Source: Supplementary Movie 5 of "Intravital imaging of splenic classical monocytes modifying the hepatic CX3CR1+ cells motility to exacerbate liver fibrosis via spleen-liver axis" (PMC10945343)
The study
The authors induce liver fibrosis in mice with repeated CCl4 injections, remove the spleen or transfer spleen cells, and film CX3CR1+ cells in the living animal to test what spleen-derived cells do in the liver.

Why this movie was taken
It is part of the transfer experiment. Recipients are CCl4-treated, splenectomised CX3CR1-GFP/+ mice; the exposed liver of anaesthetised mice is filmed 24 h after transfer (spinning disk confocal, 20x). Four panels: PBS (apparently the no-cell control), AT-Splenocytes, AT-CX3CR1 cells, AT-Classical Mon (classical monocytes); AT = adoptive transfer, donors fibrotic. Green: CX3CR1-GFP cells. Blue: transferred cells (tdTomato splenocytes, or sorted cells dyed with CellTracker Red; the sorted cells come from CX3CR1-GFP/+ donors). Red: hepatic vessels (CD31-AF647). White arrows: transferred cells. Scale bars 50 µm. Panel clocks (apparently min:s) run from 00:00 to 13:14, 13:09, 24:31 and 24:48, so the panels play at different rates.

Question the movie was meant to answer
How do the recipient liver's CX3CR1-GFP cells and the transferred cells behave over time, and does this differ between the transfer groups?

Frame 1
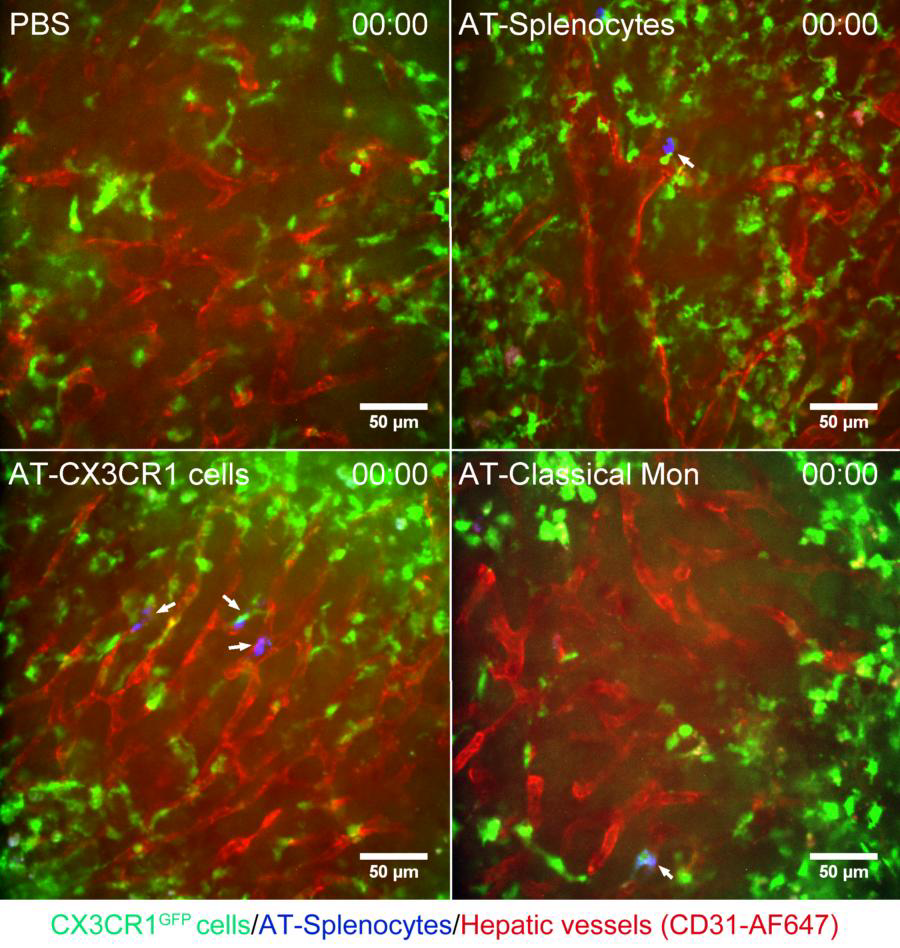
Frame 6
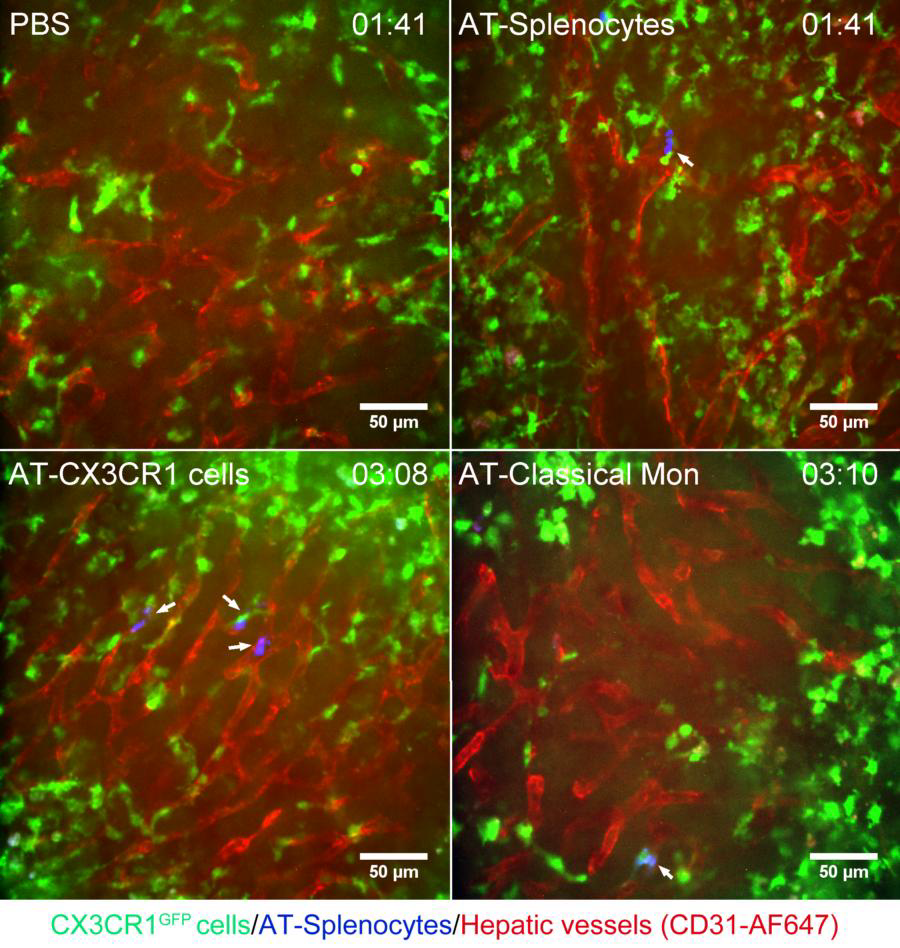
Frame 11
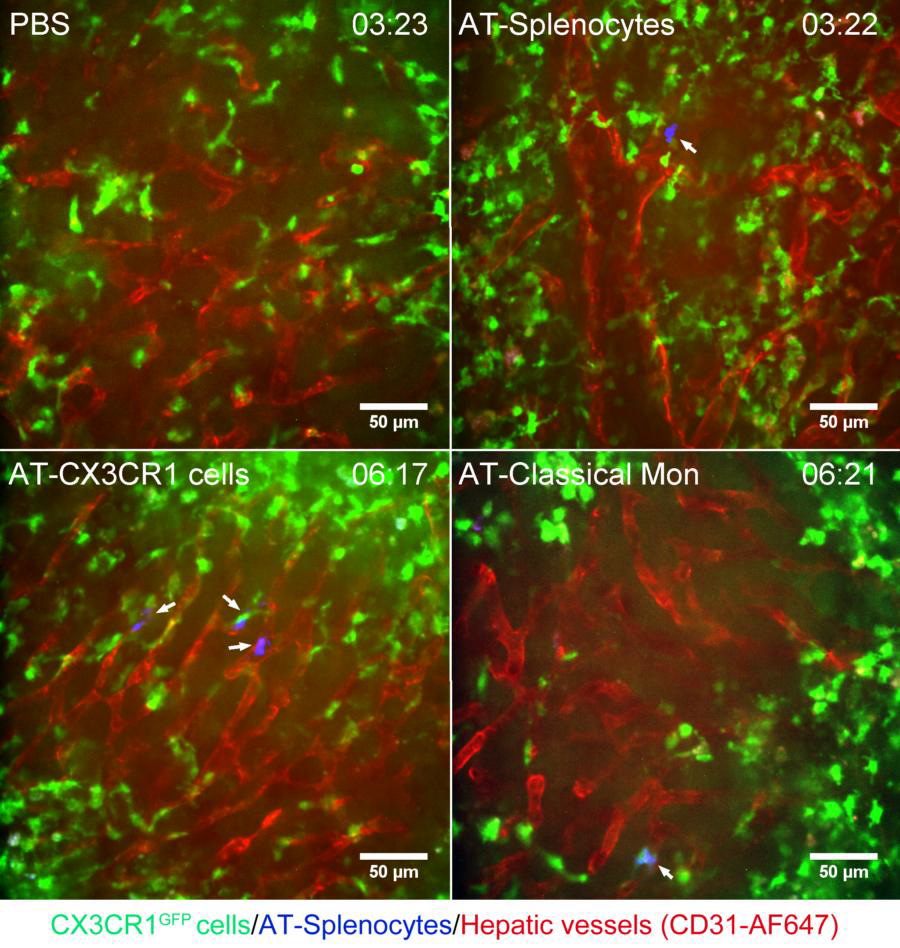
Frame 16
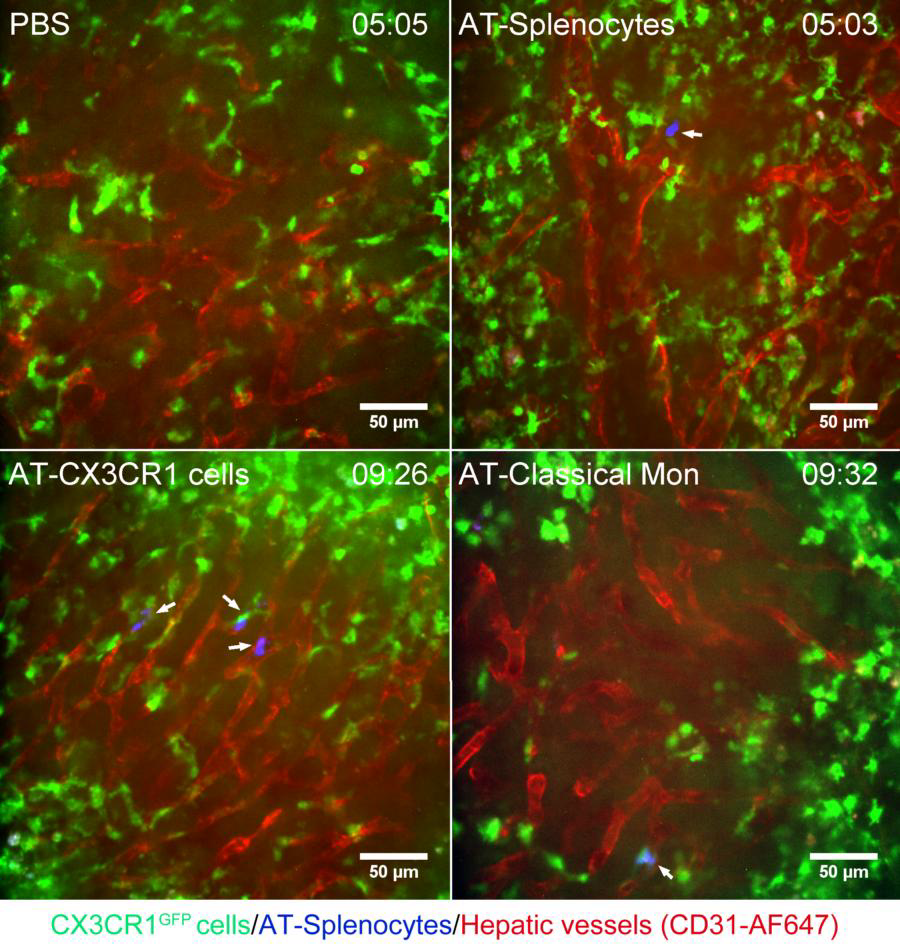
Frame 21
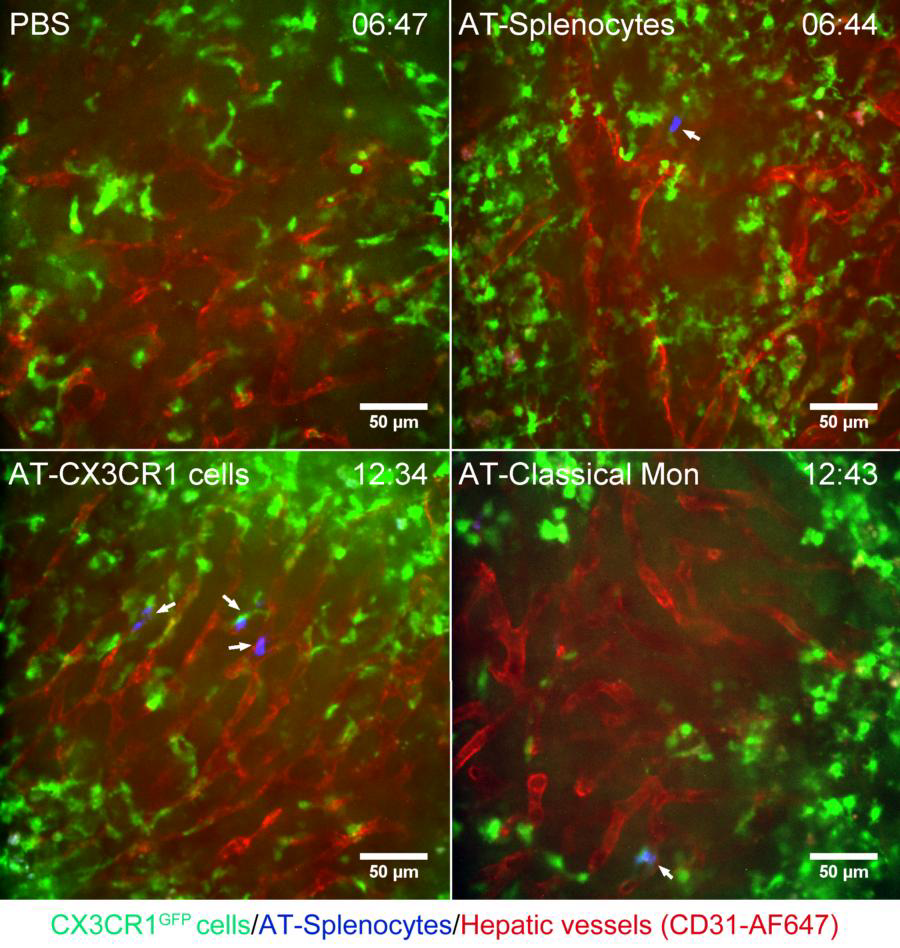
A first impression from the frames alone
The dense GFP networks are poor in sharp CD31 vessels and may be another compartment, such as liver capsule macrophages or scar. Seen: in three fields the densest GFP cells lie where few sharp CD31 sinusoids are visible, while regions with clear sinusoids hold sparser GFP cells. The boundaries last the whole movie. Known: the liver capsule holds a network of CX3CR1+ macrophages, and fibrotic septa gather monocyte-derived cells. Inference: a curved liver surface could put part of each optical section in the capsule. GFP coverage and the settled fraction would then depend on how much capsule or scar is sampled as well as on transfer. Poor antibody access or out-of-focus depth are alternatives.

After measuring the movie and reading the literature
Dense immune-cell bands probably mark damaged lobule borders
In two of the four fields, crowded green immune cells lie where blood vessels look sparse, most likely because these fields cut the injured borders between liver islands that the paper's own mosaics already show.

What was not tested comes first: the movies carry no collagen, depth, capsule or vein-identity signal. The measurements show where GFP and CD31 lie; the cause is inferred.

The first reader named three fields. The inverse GFP/vessel pattern holds in two. In the classical-monocyte field the tile correlation is -0.48, negative in 40 of 40 frames and 9 of 9 analysis settings, and, with radius held constant, beyond all 15 controls using another GFP image. The CX3CR1-cell field gives -0.40, but transplanted GFP masks average -0.18 and one of 15 radius-corrected controls matches it, so shading contributes. The splenocyte field is slightly positive in every frame; PBS shows nothing. GFP layouts persist in all four (0.91-0.98).

It seldom repeats: clear in 1 of 11 other CCl4 panels, weak in two, absent in eight. One oil panel with 1% GFP coverage gives a nominal value too, which warns against small correlations.

Capsule looks unlikely but is not excluded. Oil livers also have a capsule, yet GFP covers 0.5-1.2% in S1-S2. In four of four fibrotic fields with a large vein in focus, the lumen holds less GFP than its flank. Neither positive field has such a vein. In two of the four, GFP increases away from the vein instead of forming a cuff. GFP edges are softer in dense zones in all four main panels, which crowding or depth could cause.

The ordinary explanation is in the paper. Mosaics show GFP bands around sinusoid-rich islands, and cell positions are plotted with most near the border, unchanged by transfer. S12A shows these same fields without comment. Collagen and alpha-SMA bands occur in the model. I therefore think, at about 70%, that the two positive fields cut injured borders. Whether those are septa, and whether vessels there are lost or merely dim, is open.

A modest caution remains. Single fields sample border and interior unequally; single-field GFP area (Fig 3B) is higher than mosaic area (Fig 2C). I found no region-matched motility or stated depth in the passages searched.

One further lead: in repeated CCl4 injury the vessel at a pseudolobule's centre is portal, often misread as central, and the source's ref 30 describes fibrotic liver by portal lobules. The paper's central-vein distances after CCl4 deserve a marker check. No movie here can decide it.

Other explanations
1. Shading, antibody access, tilt or depth blur making vessels seem absent, about 20% as main cause. For: CD31 dims outward; mosaic tiles have dark seams; CX3CR1 panel partly reproduced by transplanted masks; softer GFP edges. Against: monocyte field beats 15 of 15 radius-corrected controls. True vessel loss and poor staining inside a band cannot be separated.
2. Capsular macrophages, about 7%. For: surface imaging, marginal position; the network is known (cited). Against: oil livers also have a capsule but 0.5-1.2% coverage in S1-S2; 4 of 4 lumens are spared. These are indirect: oil fields may lie deeper, capsular cells may expand with injury, and both positive fields lack a vein to test. Not excluded.
3. Chance patchiness, about 3%: beaten by the shift null in 2 of 4 panels.

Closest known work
Nearest: PMC10945343, the source (opened): GFP concentrated toward lobule borders, plotted. Left: a per-field GFP/CD31 measure, positive in 2 of 4 panels, and no region-matched motility found.
PMC5763089 (opened): in repeated-CCl4 mice the pseudolobule's central vessel is a portal vein and central veins lie in fibrotic streets; no CX3CR1 or live imaging.
PMC9330531 (opened, passages): the source's ref 30; fibrotic liver mainly fits portal lobules, CD11c+ cells gather at their border after CCl4; cleared tissue, other cell type. Cites Sierro 2017 for capsular CX3CR1+ macrophages (not opened).
PMC12971471, PMC6856722: found, not opened.

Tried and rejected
Inverse pattern as a general rule: fails in 2 of 4 main and 8 of 11 other CCl4 panels. GFP cuff around large veins as a rule: fails in 2 of 4. Mean red as vessel measure: confounded by outward dimming. GFP edge sharpness as depth test: confounded by crowding; softer in dense zones in 4 of 4 panels, PBS included. Flow direction: GFP cells in the lumen from frame 27 linger or shift slowly at 20 s per frame; direction of blood flow not readable. Mosaic seams as cause of bands: judged by eye only; some bands cross tile interiors.

